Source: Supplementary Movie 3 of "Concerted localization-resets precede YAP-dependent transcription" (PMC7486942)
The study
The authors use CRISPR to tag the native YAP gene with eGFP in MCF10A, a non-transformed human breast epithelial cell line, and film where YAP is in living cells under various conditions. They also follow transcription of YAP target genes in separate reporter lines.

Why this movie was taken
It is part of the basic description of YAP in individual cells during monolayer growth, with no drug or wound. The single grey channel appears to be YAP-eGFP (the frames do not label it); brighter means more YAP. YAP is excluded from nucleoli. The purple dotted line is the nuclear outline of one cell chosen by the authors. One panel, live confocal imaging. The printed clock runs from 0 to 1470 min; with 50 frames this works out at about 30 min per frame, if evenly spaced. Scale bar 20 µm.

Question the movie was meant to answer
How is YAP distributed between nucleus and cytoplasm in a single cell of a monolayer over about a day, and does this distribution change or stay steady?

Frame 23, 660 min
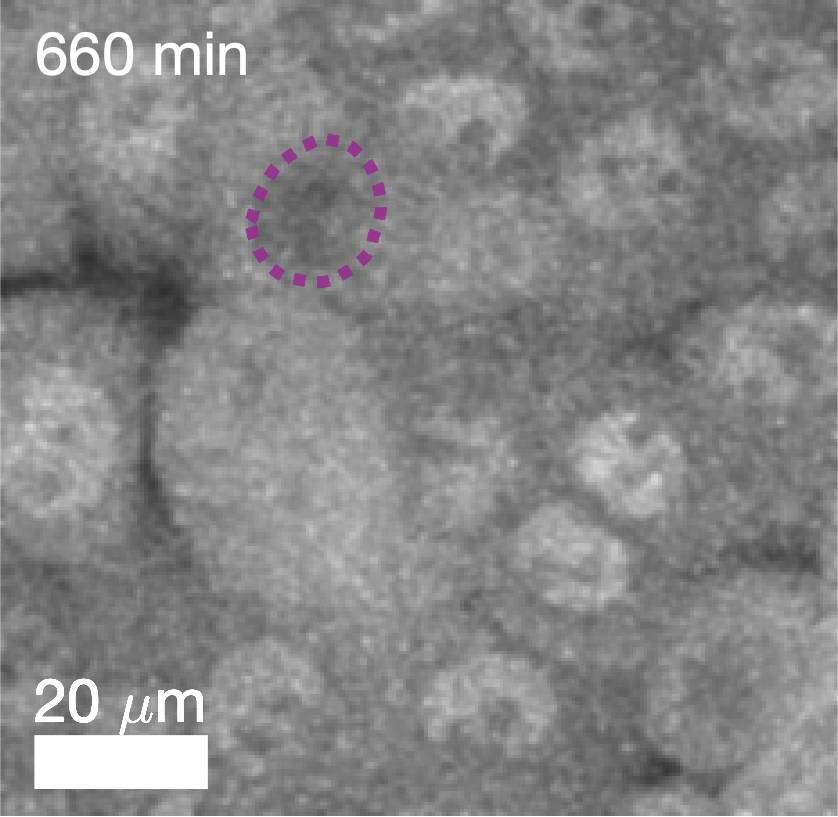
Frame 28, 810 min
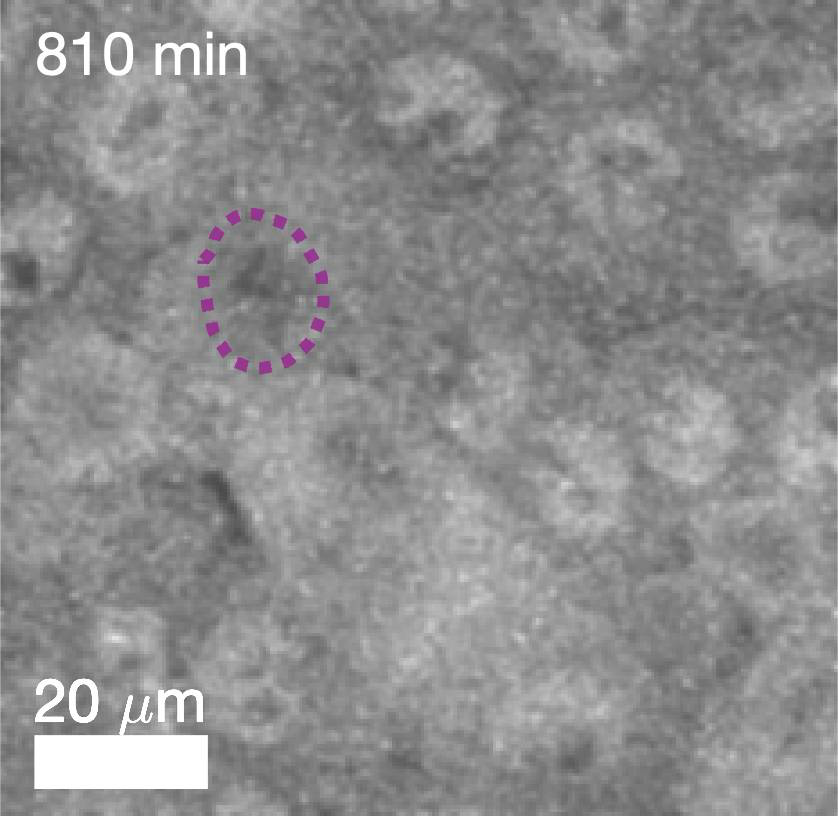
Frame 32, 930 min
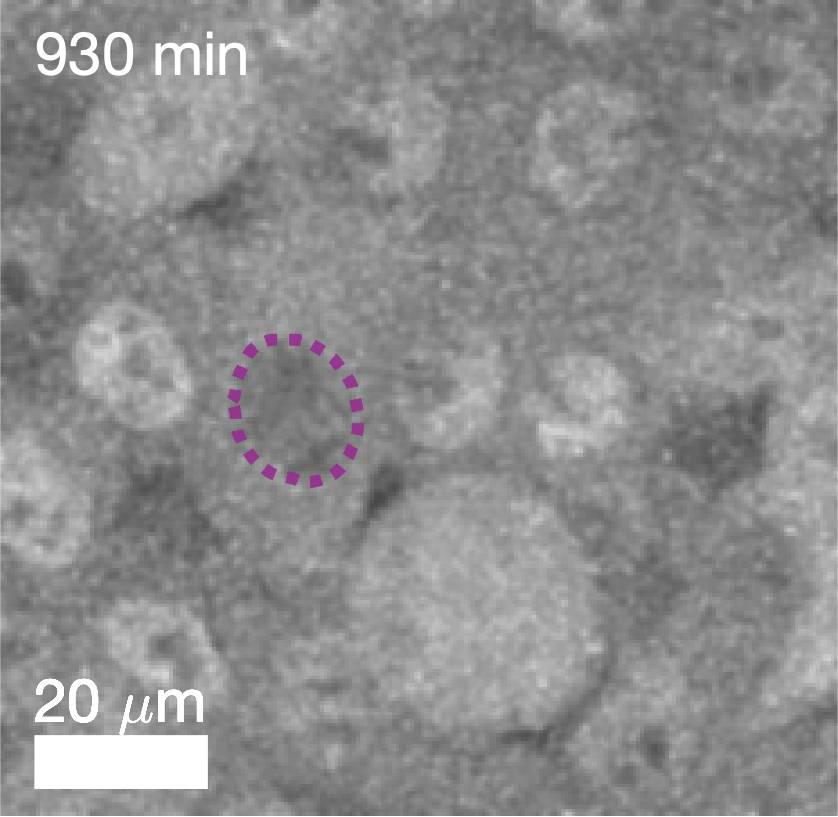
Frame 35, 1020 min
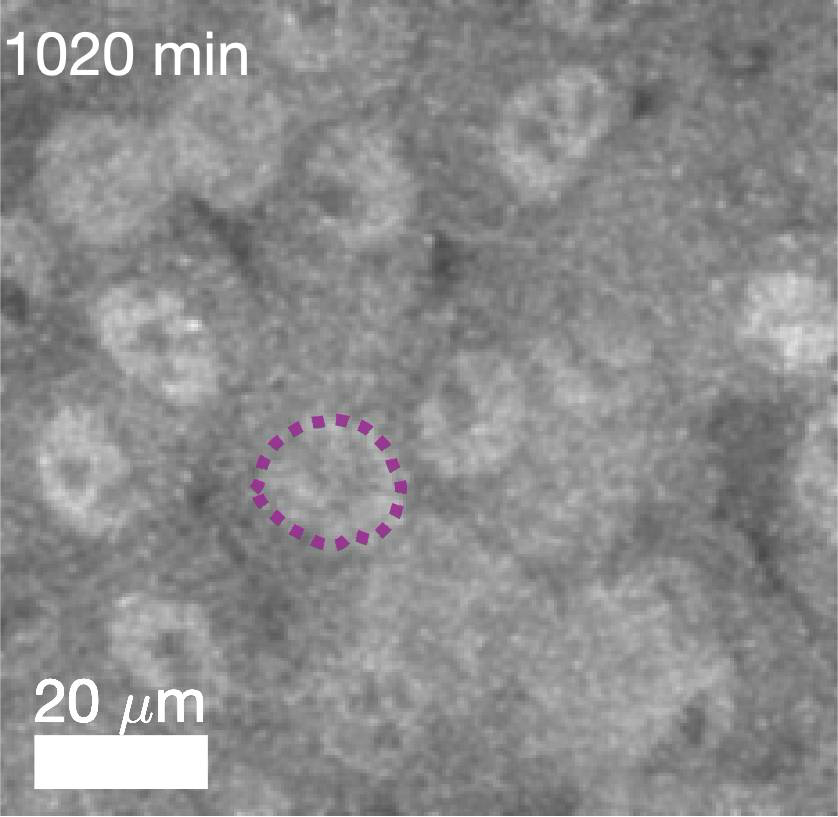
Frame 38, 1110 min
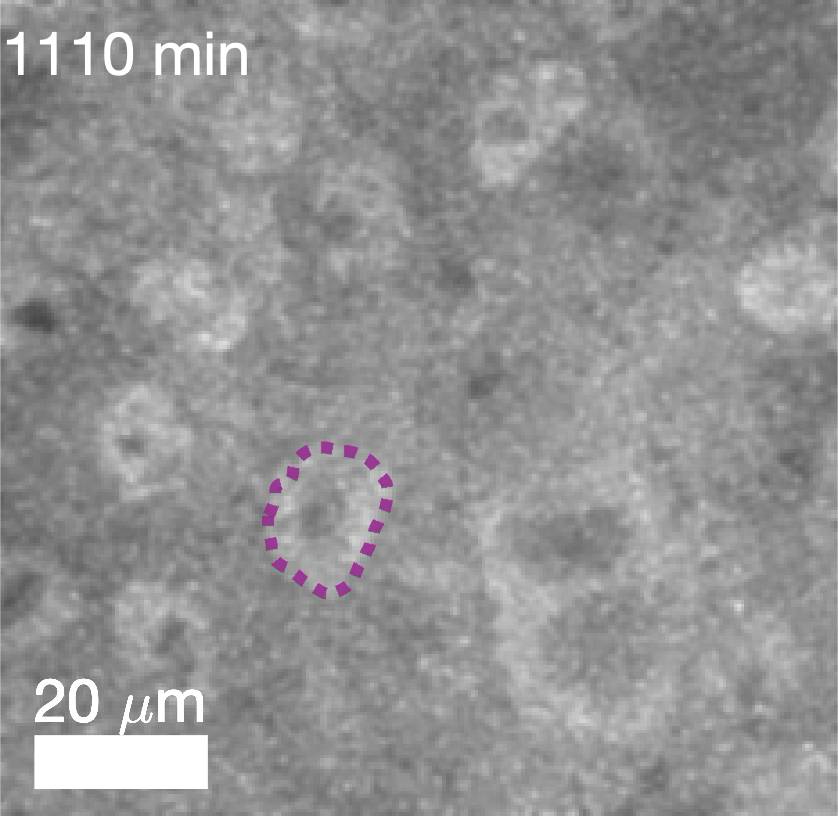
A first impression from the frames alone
A giant cell with two YAP-poor patches rounds up and again shows two YAP-poor regions in one bright cytoplasm. Seen: at 870-900 min the cell has two YAP-poor patches. At 930 min it is a sphere about 29 µm across, whereas rounded neighbours at 480 and 750 min are about 20-21 µm, which as spheres means nearly threefold volume. By 1080-1110 min two YAP-poor areas lie in a continuous bright cytoplasm without visible separation. Inference: a binucleate or tetraploid cell may have entered mitosis and failed cytokinesis, or it rounded temporarily. Established: tetraploidy and failed cytokinesis can activate LATS, which would fit YAP-poor nuclei, unlike the ordinary daughters here that rapidly refill.

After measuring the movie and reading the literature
A big two-nucleus cell rounds up, then flattens
One large, probably two-nucleus breast cell rounds up and afterwards two YAP-poor areas are seen in one bright body again, but without DNA or membrane labels it cannot be said that it tried to divide and failed, and one other cell with about four nuclei in the same study keeps YAP in them.

Stated first: the tests that would settle this (DNA and membrane labels, a z-stack, finer time steps, LATS inhibition) cannot be run on this movie, and everything below concerns one cell.

The first reader's main sightings hold up. At 870-900 min a large bright cell contains two YAP-poor patches (core/ring 0.81 and 0.90-0.93, against 0.99-1.04 in 8 of 8 patch-free spots). At 930 min it is a near-circular body about 1.37 times wider than two other rounded cells, or 2.6 times their volume if all were spheres; later frames give 2.1-2.2 with poor fits. At 1080-1140 min two patches lie in one bright body in 3 of 3 frames (0.78-0.94), the band between them as bright as the rim.

Less firm is that one cell does all this. At 1020 min the bright material is lobed, with a notch, and shifts about 16 µm; one patch is missing at 1050 min. Frames are 30 min apart, and borders between living cells are often invisible, so the missing dark line is weak evidence.

Two of two comparison spheres, at 480 and 750 min, are two cells one frame later. Three daughter nuclei reach 1.24-1.32 by 120-180 min, whereas the giant's patches are 0.80-0.94 at 150-210 min. Yet one of the three was 0.95 at 60 min, so the contrast is only suggestive. Fig. 3a hints at two groups of nucleoli in this cell before rounding. I favour an attempted mitosis that left one body (about 40%), over true division (30%), rounding without mitosis (25%) and artefact (5%).

The tetraploidy-LATS link is untested and not needed. The patches were YAP-poor before the event. The paper reports that crowding lowers nuclear YAP (text), though I did not measure crowding here. The outlined one-nucleus neighbour also turns YAP-poor. The one multinucleate cell measured elsewhere, in Movie 4, has YAP-rich nuclei (1.17-1.53 in 3 of 3), though it is spread at low density. A second, in crowded Movie 2, is YAP-poor like its neighbours.

I found no mention of binucleate cells in the paper's text, Figs 3 and 7, or supplement word searches; supplementary figure pages were not viewed. The nearest paper opened, PMC5349991, shows LATS2 phosphorylation after induced cytokinesis failure. What is left as new is at most one unlabelled cell whose YAP is seen before and after rounding.

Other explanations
1. Division into daughters (two, or tripolar), the 1080-1140 min pair being two daughters or one a neighbour: about 30%. For: lobes and notch at 1020 min, material spread wider than the sphere, borders often invisible. Against: no dip between patches; slow refilling. The two daughters of the 480-min sphere have N/C 1.09-1.13 at 30 min, 1.15-1.16 at 60 min and 1.24-1.32 at 120-150 min; one apparent daughter of the 750-min sphere has 0.95, 1.11 and 1.30 at 60, 120 and 180 min; the giant's patches are 0.85-0.94 at 150 min, 0.80-0.86 at 180 and 0.89-0.92 at 210. Only 3 daughters from 2 divisions, and the 0.95 shows that refilling varies. 
2. Transient rounding or bulging without mitosis in a crowded, layered sheet: about 25%. For: before 810 min the cell is a bright patch whose nuclei hardly show, so the section may simply miss them; other cells bulge with dark clefts (360-390 min). Against: nearly circular outline with no nucleus visible at 930-960 min. 
3. Focus or section artefact creating the patches: about 5%. Contrast is outside the null (8 of 8 null spots 0.99 or above), apart from the shallow 0.93-0.94 patches; field median changes smoothly. 
Tetraploidy-LATS as the cause of YAP-poor nuclei: 5-10%, untested.

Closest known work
Nearest paper opened: PMC5349991: citron kinase depletion causes cytokinesis failure and LATS2 phosphorylation in hTERT-RPE1, but not in HeLa or HCT116; it credits an earlier paper (its ref. 34) for the general finding. Same proposed link; differs in being induced, by western blot, with no live YAP. 
PMC7486942 (source, opened): normal mitotic YAP reset and density-driven exclusion; no binucleate case found. 
PMC6650394 (opened): giant colorectal cancer cells with nuclear YAP, the opposite localisation; different cells and condition. 
PMC5355243 (abstract only): live imaging of divisions of binucleate cells after asbestos; no YAP in the abstract. 
PMC2669054 (abstract only): multinucleation followed by acytokinetic division in a tumour line. 
PMC8767199 (abstract only): mitotic reset of YAP in live mouse embryos. 
LEFT AS NEW: at most one unlabelled MCF10A cell in which live YAP is seen before and after a rounding. I found no such record in 7 searches of the open literature.

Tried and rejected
A chromosome-shaped YAP hole in the sphere: smoothed interior minimum/mean 0.88-0.94 in the giant (3 frames) and 0.92 in 2 of 2 neighbours that divide, so it cannot test mitosis. No dark line between the patches as proof of one cytoplasm: too weak. Absolute microns: scale-bar conflict with Fig. 3a. Slow refilling as proof against normal division: 1 of 3 daughters was also slow at first. A third bright nucleus at 510 min (N/C 1.28), counted as a daughter in my first draft, was removed because a nucleus was probably already there at 480 min. Frame duplication: none; adjacent-frame correlations 0.44-0.72.

